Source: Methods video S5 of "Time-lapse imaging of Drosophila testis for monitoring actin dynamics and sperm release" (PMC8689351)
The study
A protocol for filming intact adult Drosophila testes ex vivo, dissected and stuck to a poly-L-lysine-coated coverslip in plain PBS, to follow late spermatid maturation for up to about 4–6 h.

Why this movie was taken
To demonstrate long-term, low-magnification imaging of spermatid cysts, without drug treatment. The parts appear to run one after the other, starting with a title card. Part A (labelled individualisation): sqh::utr-GFP/+; protB-dsRed/+ testis, confocal; green is Utrophin-GFP, which binds F-actin; red is ProtamineB-dsRed, marking spermatid heads, grouped in nuclei bundles. Part B: dj-GFP/protB-dsRed testis, wide-field (20x objective, EMCCD camera); green is DonJuan-GFP, marking mitochondrial derivatives along the sperm tails; red is again spermatid heads. The protocol recommends 5–10 min between frames for such events; the exact interval here is not stated. A clock is printed in minutes; the last frame reads 180 min, scale bar 100 µm. That the last frame belongs to part B is inferred from its appearance.

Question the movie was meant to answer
How do the shape and position of the spermatid head bundles, their associated F-actin and the spermatid tails behave over several hours?

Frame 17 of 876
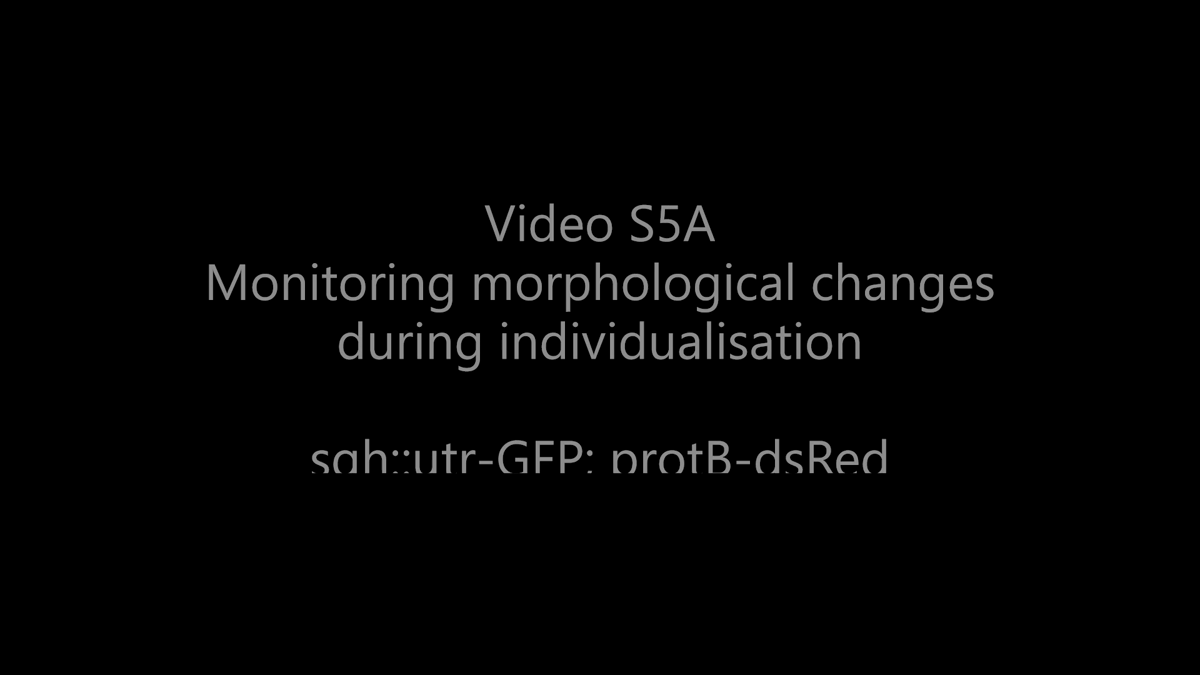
The adult Drosophila testis builds sperm in cysts: 64 spermatids, still joined by cytoplasmic bridges, elongate together to nearly 2 mm inside two somatic cells. The head cyst cell caps their bundled nuclei and the tail cyst cell ensheathes the tails. From earlier work, once protamines have replaced histones and the nuclei have condensed into needles, an F-actin cone assembles around each nucleus. The 64 cones then travel together down the tails, stripping excess cytoplasm into a cystic bulge and wrapping each spermatid in its own membrane; this is individualisation. Afterwards the cyst coils toward the base of the testis, and actin in the head cyst cell holds the heads together until sperm are released into the seminal vesicle.

Part A should test how far this runs in an isolated, undrugged testis. ProtamineB-dsRed will show whether the head bundles stay tight and where they move, and Utrophin-GFP whether F-actin stays at the heads or leaves as cones. Because the sqh promoter is broadly active, Utrophin-GFP probably also marks actin in somatic cells, so location must separate cones from cyst-cell actin.

No tissue is visible yet: this title card gives only the process and genotype, so the starting stage of the cysts is unknown.

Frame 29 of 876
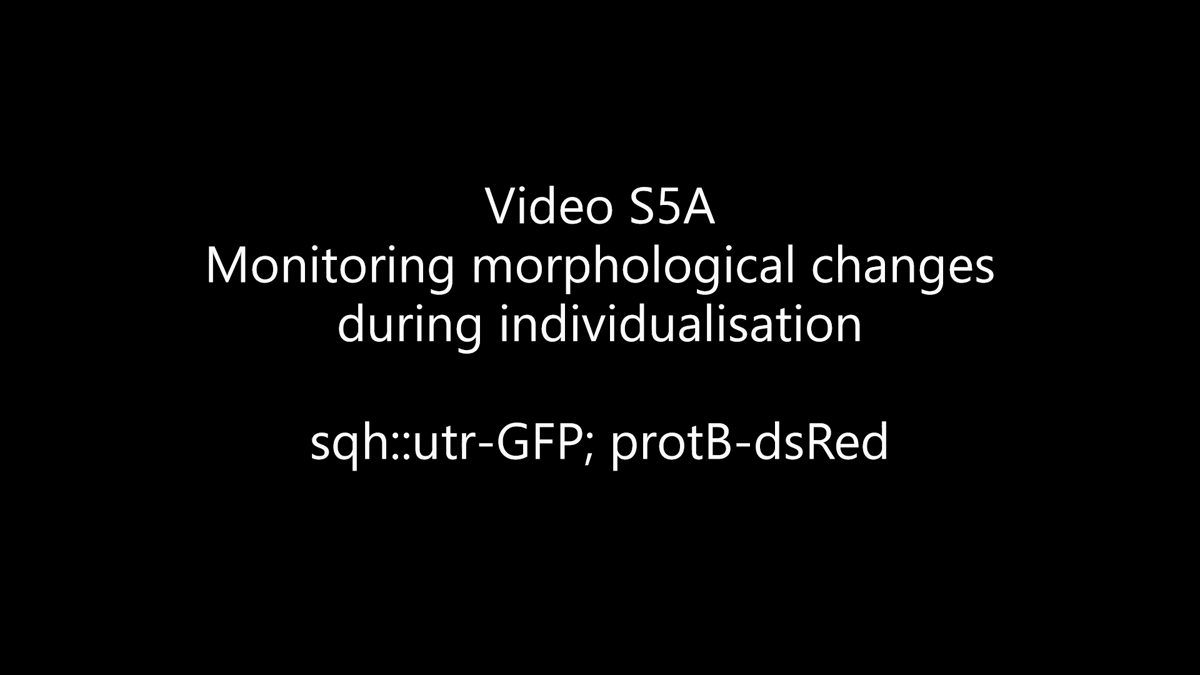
No spermatid or cyst cell is visible yet. The title card has only become fully legible, so no biological time has passed and the starting stage of the cysts is still open.

The title's promise of shape changes during individualisation does raise a question of pace. In cultured cysts from other work, actin cones move down the tails at a few micrometres per minute, so covering a tail of nearly 2 mm takes around ten hours. A testis that survives 4–6 h in plain PBS could therefore show only part of that journey for any one cyst. If cones are active here, Utrophin-GFP should separate steadily from the ProtamineB-dsRed heads by tens to hundreds of micrometres over the recording. F-actin that stays on the heads would instead fit cones that have not yet departed, or actin in the head cyst cell after individualisation.

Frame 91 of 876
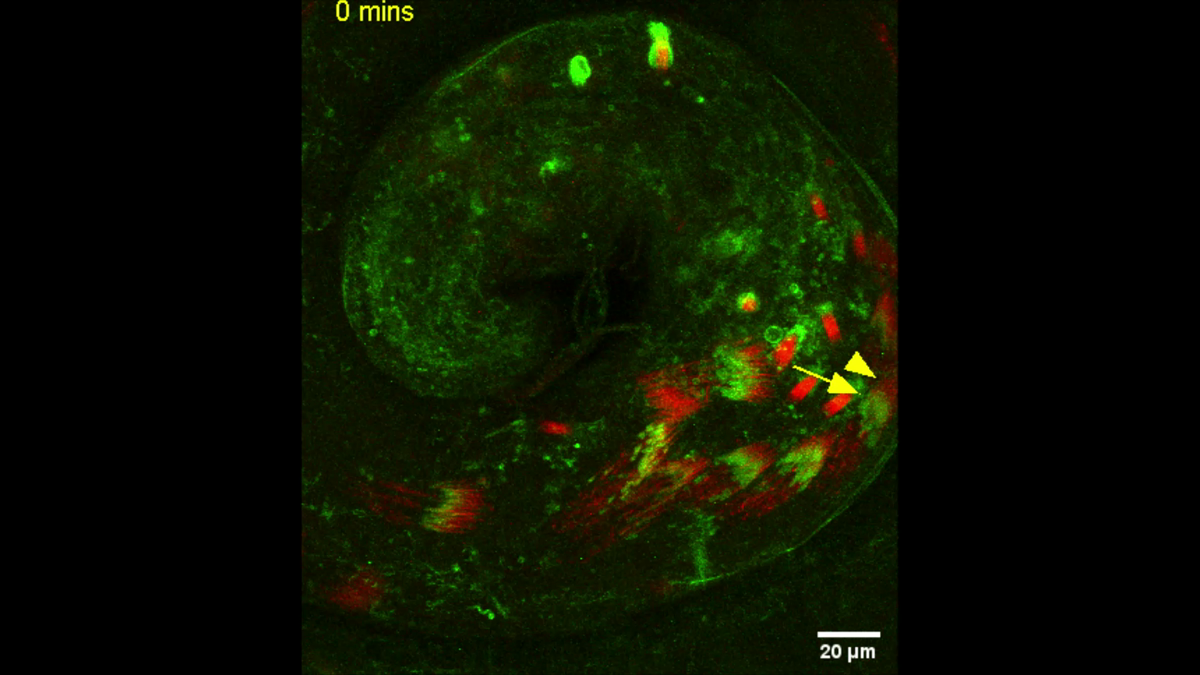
The isolated testis starts with cysts at several late stages side by side, which settles the open question of starting stage. Some have packed their ProtamineB-dsRed nuclei into rods about 10 µm long, roughly one needle nucleus, so their heads are aligned in register. In others the heads are splayed or staggered over 20–40 µm, with Utrophin-GFP in a streaky band across them. That pattern fits investment cones assembled on individual nuclei and not yet departed. The tight rods with F-actin at one end or around them, including the strongly coated one near the outer wall, may be post-individualisation bundles held by the head cyst cell, though this is a guess from shape.

An arrow and arrowhead single out one loose, actin-associated bundle by the testis wall, probably the cyst to follow. At 0 min no movement can be judged, and the roughly 190 µm field holds only a fraction of each tail, so departing cones could soon leave view.

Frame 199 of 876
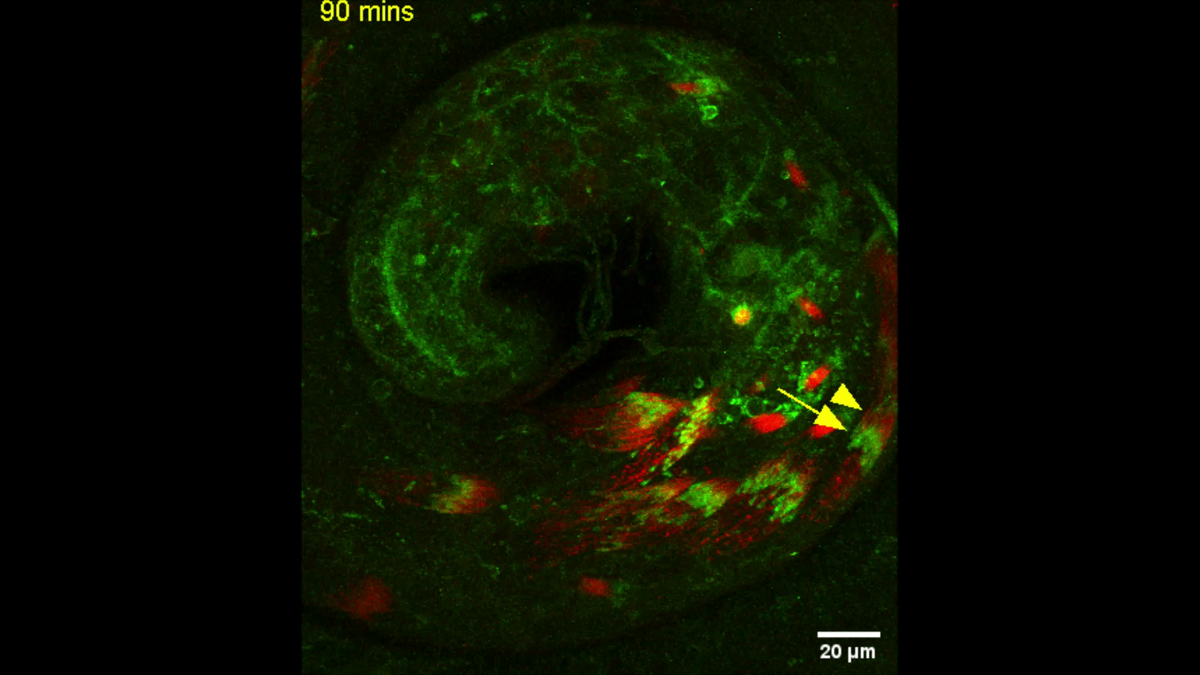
Over 90 min the loose cysts keep moving and changing shape, but none visibly sends its cones away. Utrophin-GFP stays beside or within the ProtamineB-dsRed heads, including at the marked cyst. At the few µm/min known from cultured cysts, departed cones would be hundreds of micrometres away, so these are probably assembling, waiting or stalled in PBS.

The marked bundle and the loose bundles beneath it shift together by about 13–15 µm, suggesting tissue movement, perhaps from sheath muscle. The upper loose bundle moves farther, about 27 µm tailward, while the neighbouring beaded actin band shifts the opposite way. One tight rod travels about 20 µm toward the other tight rods in the first 30 min, then becomes hard to follow.

The most mature cyst changes most. The strongly coated rod by the wall loses much of its Utrophin-GFP by 30 min as it turns, and from about 65 min its heads protrude from the remaining actin toward the presumed base, as if slipping out of the head cyst cell; a focal shift could contribute. A nearby actin coat without clear heads breaks into rings and fades by 45 min, perhaps an empty actin cap like those seen in fixed testes (PMC2683793).

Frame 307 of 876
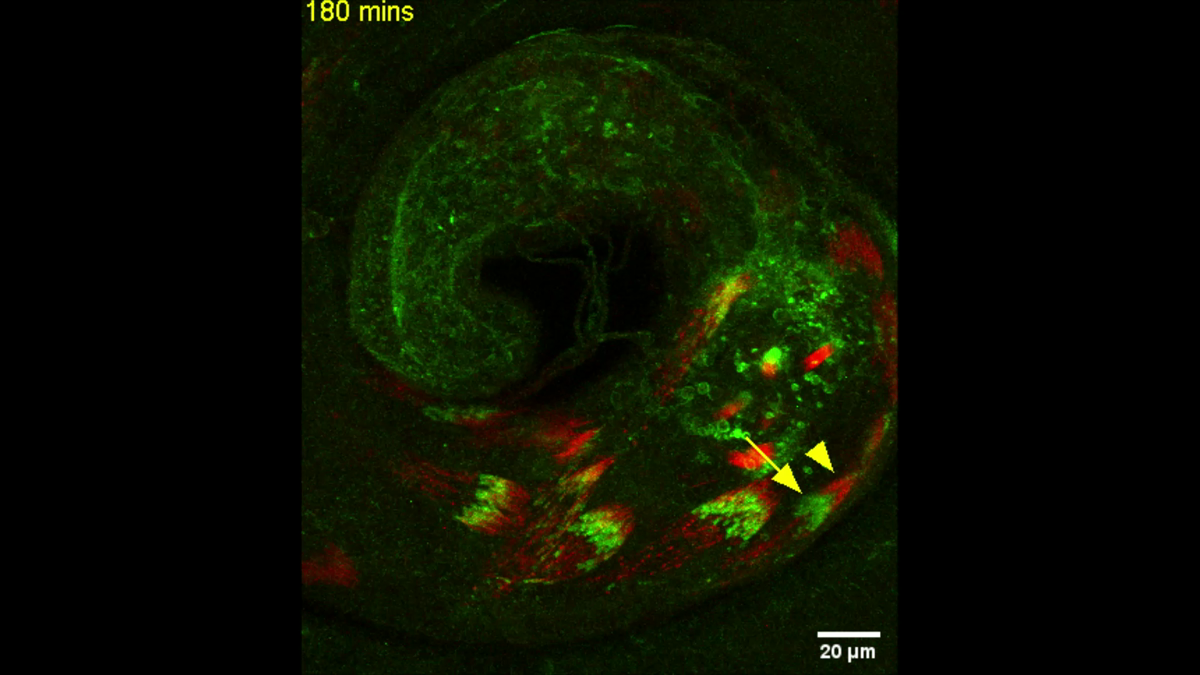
Each spermatid cyst now moves largely on its own path, and one may be releasing its sperm. The tight heads slipping from their actin coat draw into a thin thread at 95 min and vanish by 100 min, while actin remains; faint separate needles lie nearby for about 30 min. Sperm withdrawn tail-first from the head cyst cell, as described earlier (PMC6398457), would look like this, but loss of focus is not excluded.

The beaded bundle slides about 40 µm baseward along the inner wall, mostly by 120 min, and thins as its Utrophin-GFP dims, while two lower loose bundles shift by different amounts the opposite way, so a shared contraction cannot explain this alone.

In the cysts that keep their actin, it becomes a brighter comb on the tail side of a ProtamineB-dsRed cap, which fits cones growing and aligning. The marked cyst travels about 27 µm with its actin still only around 10 µm from its heads. The upper comb moves about 55 µm tailward as it dims, and its gap to the nearest bright heads opens from about 10 to 35 µm between 110 and 160 min. Focus alone cannot produce that: either cones set out at about 0.5 µm/min, or a whole cyst slid past other heads, as a faint ProtamineB-dsRed band near the comb allows.

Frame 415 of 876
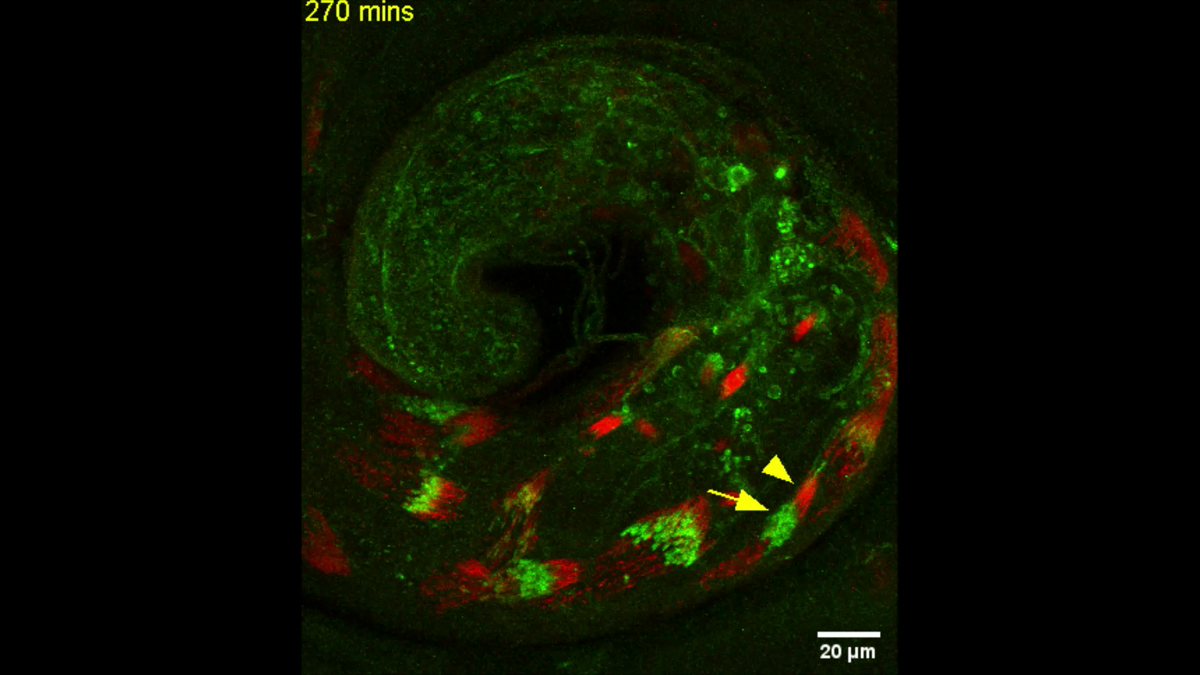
Late cysts now part in opposite directions, but not strictly by apparent stage. The four loose bundles carrying clear actin combs or bands, the marked one among them, slide tailward by about 12–26 µm, and the dimming inner-wall bundle reverses and slips about 21 µm back the same way. Two adjacent tight ProtamineB-dsRed rods split: one travels about 24 µm deeper into the presumed terminal region, the other about 15 µm tailward. A further compact rod, distinct by 225 min, moves about 17 µm baseward. Baseward travel fits coiling of individualised cysts, whereas the tailward slide suggests tissue being displaced around them.

The marked cyst packs its heads into a narrower cap and concentrates Utrophin-GFP into a dense block tailward of them. Their separation grows only from roughly 10 to 13 µm, so the cones appear to gather or advance slightly rather than travel; assembly or a stall in PBS both remain possible.

The actin at the upper loose bundle moves only about 11 µm farther tailward, while the nearby heads follow and narrow the gap from about 30 to 15 µm. Cones still travelling should have widened it, so departure there looks stalled or was a cyst sliding past its neighbour.

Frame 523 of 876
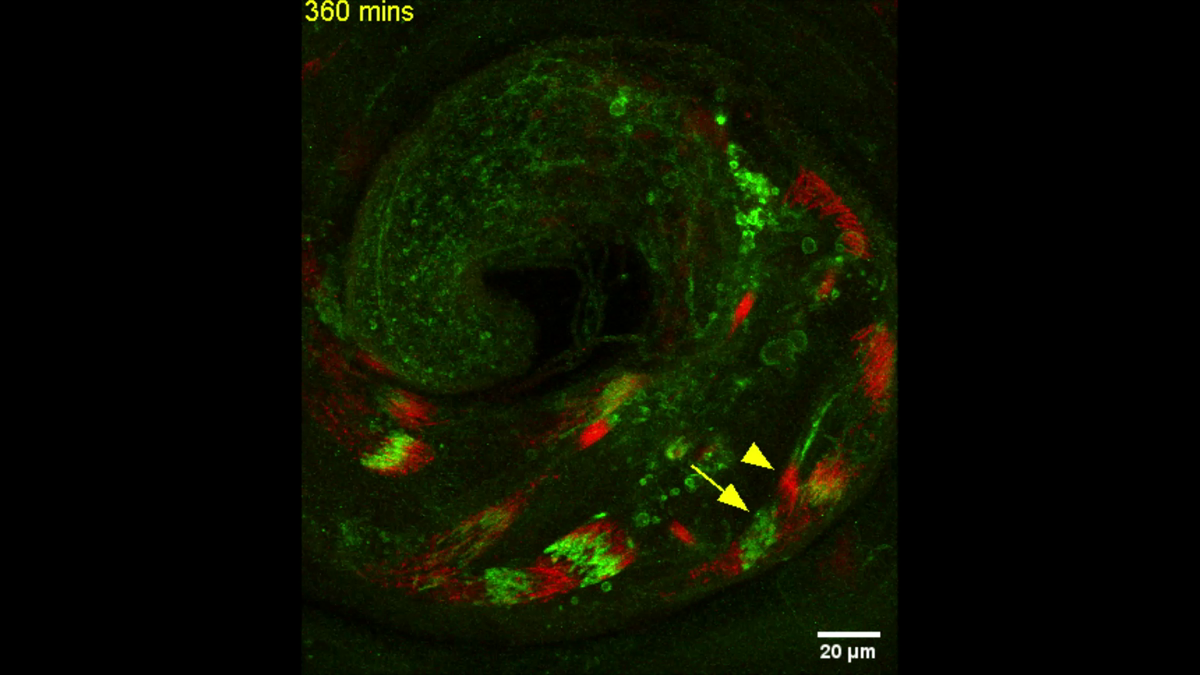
The marked cyst is probably starting, very slowly, to move its cones away from the heads. Its Utrophin-GFP block trails the ProtamineB-dsRed cap by about 13 µm at 270 min, 15 µm at 300–330 min and 20 µm at 360 min. That is roughly 0.1 µm/min, far below the pace known from cultured cysts, and the block dims and loosens as it goes, so cones may be losing actin or synchrony in PBS; focus could contribute. The large neighbouring comb stays bright and close behind its heads while its cyst slides about 26 µm tailward, so whole-cyst movement still exceeds cone movement.

A thin Utrophin-GFP strand extends from the basal end of the marked heads, short at about 300 min and some 25 µm long by 345 min, toward the presumed terminal region. It may be a head cyst cell process.

One tight rod advances another 22 µm that way, but another near the marked cyst keeps moving tailward, so direction still does not sort by stage. Actin-ringed vesicles clump and brighten in the terminal region, possibly from debris uptake or stress.

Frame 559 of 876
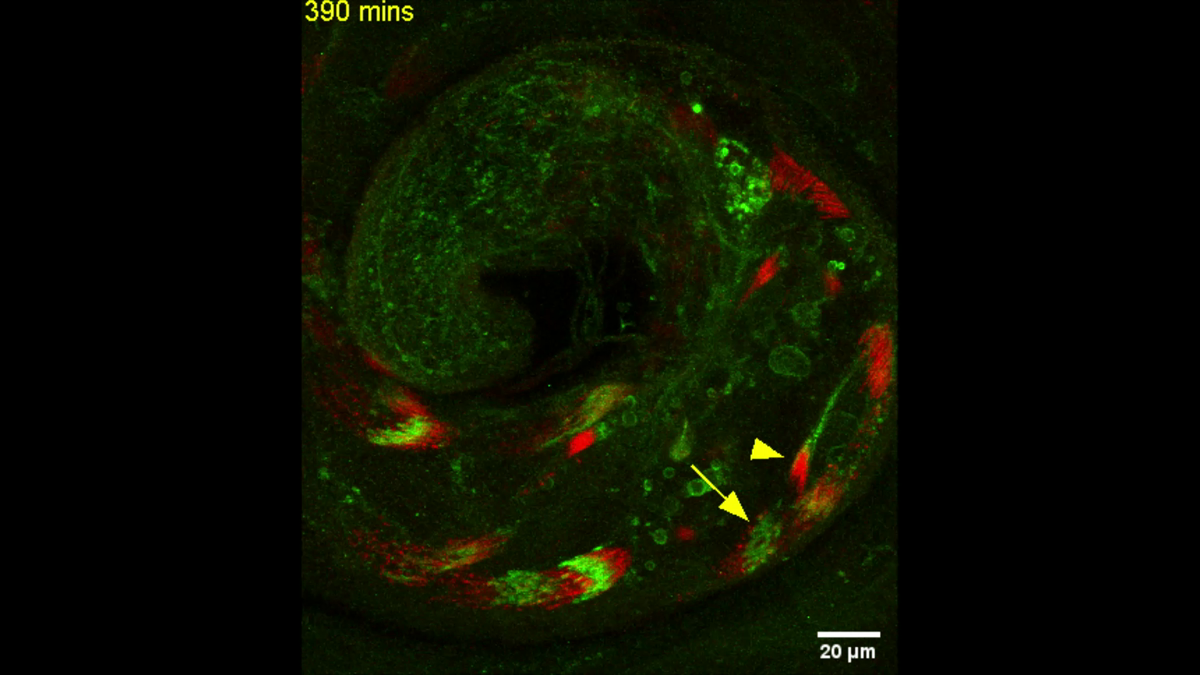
The marked cyst's heads and cones keep separating, but now mainly because the heads move. The compact ProtamineB-dsRed bundle travels about 6 µm baseward while the Utrophin-GFP block moves only about 2 µm, widening the gap from about 20 to 27 µm. I read the earlier separation as cones setting out; this interval fits head withdrawal better. Looser heads still border the block, so it may even belong to a neighbouring cyst.

The Utrophin-GFP strand stays attached to the basal end of the moving heads, consistent with a head cyst cell process guiding or pulling them, though traction is a guess. In earlier work, actin extensions of this cell cover the basal ends of the heads as individualisation begins (PMC2683793). Another tight rod advances about 14 µm into the presumed terminal region, while one deeper in the testis shifts about 5 µm the opposite way.

The large comb keeps its actin close to its heads as it narrows into a crescent, through compaction or rotation. Actin-ringed vesicles gather into a rounded mass, possibly inside one somatic cell, consistent with debris uptake or late PBS stress.

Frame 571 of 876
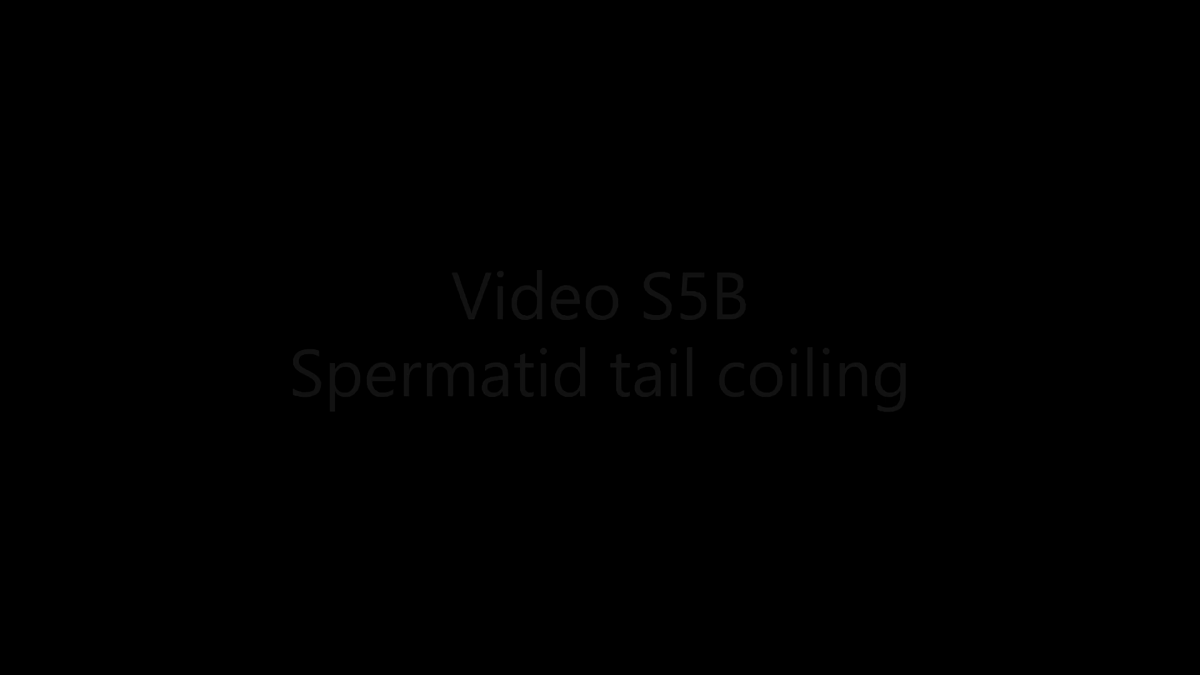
Part A ends at 390 min with no further change, and no cyst was seen to complete individualisation, although the field covers only a fraction of each tail. The marked cyst's cones ended only about 27 µm from its heads, along a tail of nearly 2 mm.

The new title, spermatid tail coiling, moves to the step after individualisation, in a different testis. From earlier work, the head bundle of an individualised cyst is anchored in the terminal epithelium while its tails are drawn toward the testis base and wound into a compact coil, which readies the sperm for release. What drives the winding is less certain; bending by the axonemes and pulling or confinement by the cyst cells are both plausible.

DonJuan-GFP on the mitochondrial derivatives should make the tails themselves visible. Coiling would bring tail signal basally and into loops while the ProtamineB-dsRed heads stay put, whereas simple tissue drift would carry both together. This would also test my guess that part A's baseward-moving rods were coiling cysts.

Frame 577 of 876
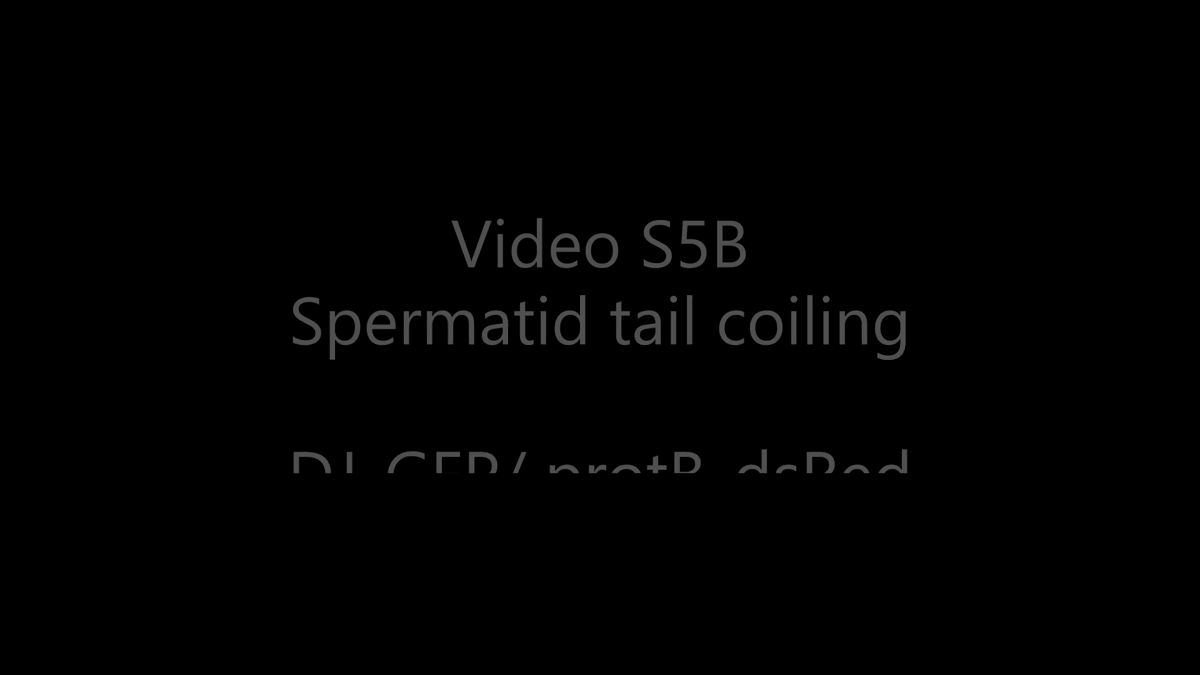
No tissue from the second testis is in view yet; only the title has advanced, now naming the DonJuan-GFP and ProtamineB-dsRed genotype, so no biological time has passed.

The change of markers limits what part B can show. Without Utrophin-GFP, neither investment cones nor the head cyst cell's actin will be visible, so stage must be judged from the tails and heads themselves. From earlier work, *don juan* mRNA is made in spermatocytes but held untranslated until spermatids are elongated, and the protein then persists on the mitochondrial derivatives of mature sperm. DonJuan-GFP should therefore pick out late cysts, but it will not by itself separate those still individualising from those already coiling. A straight bundle running away from its heads would fit the earlier stage, and loops packed near the testis base the later one.

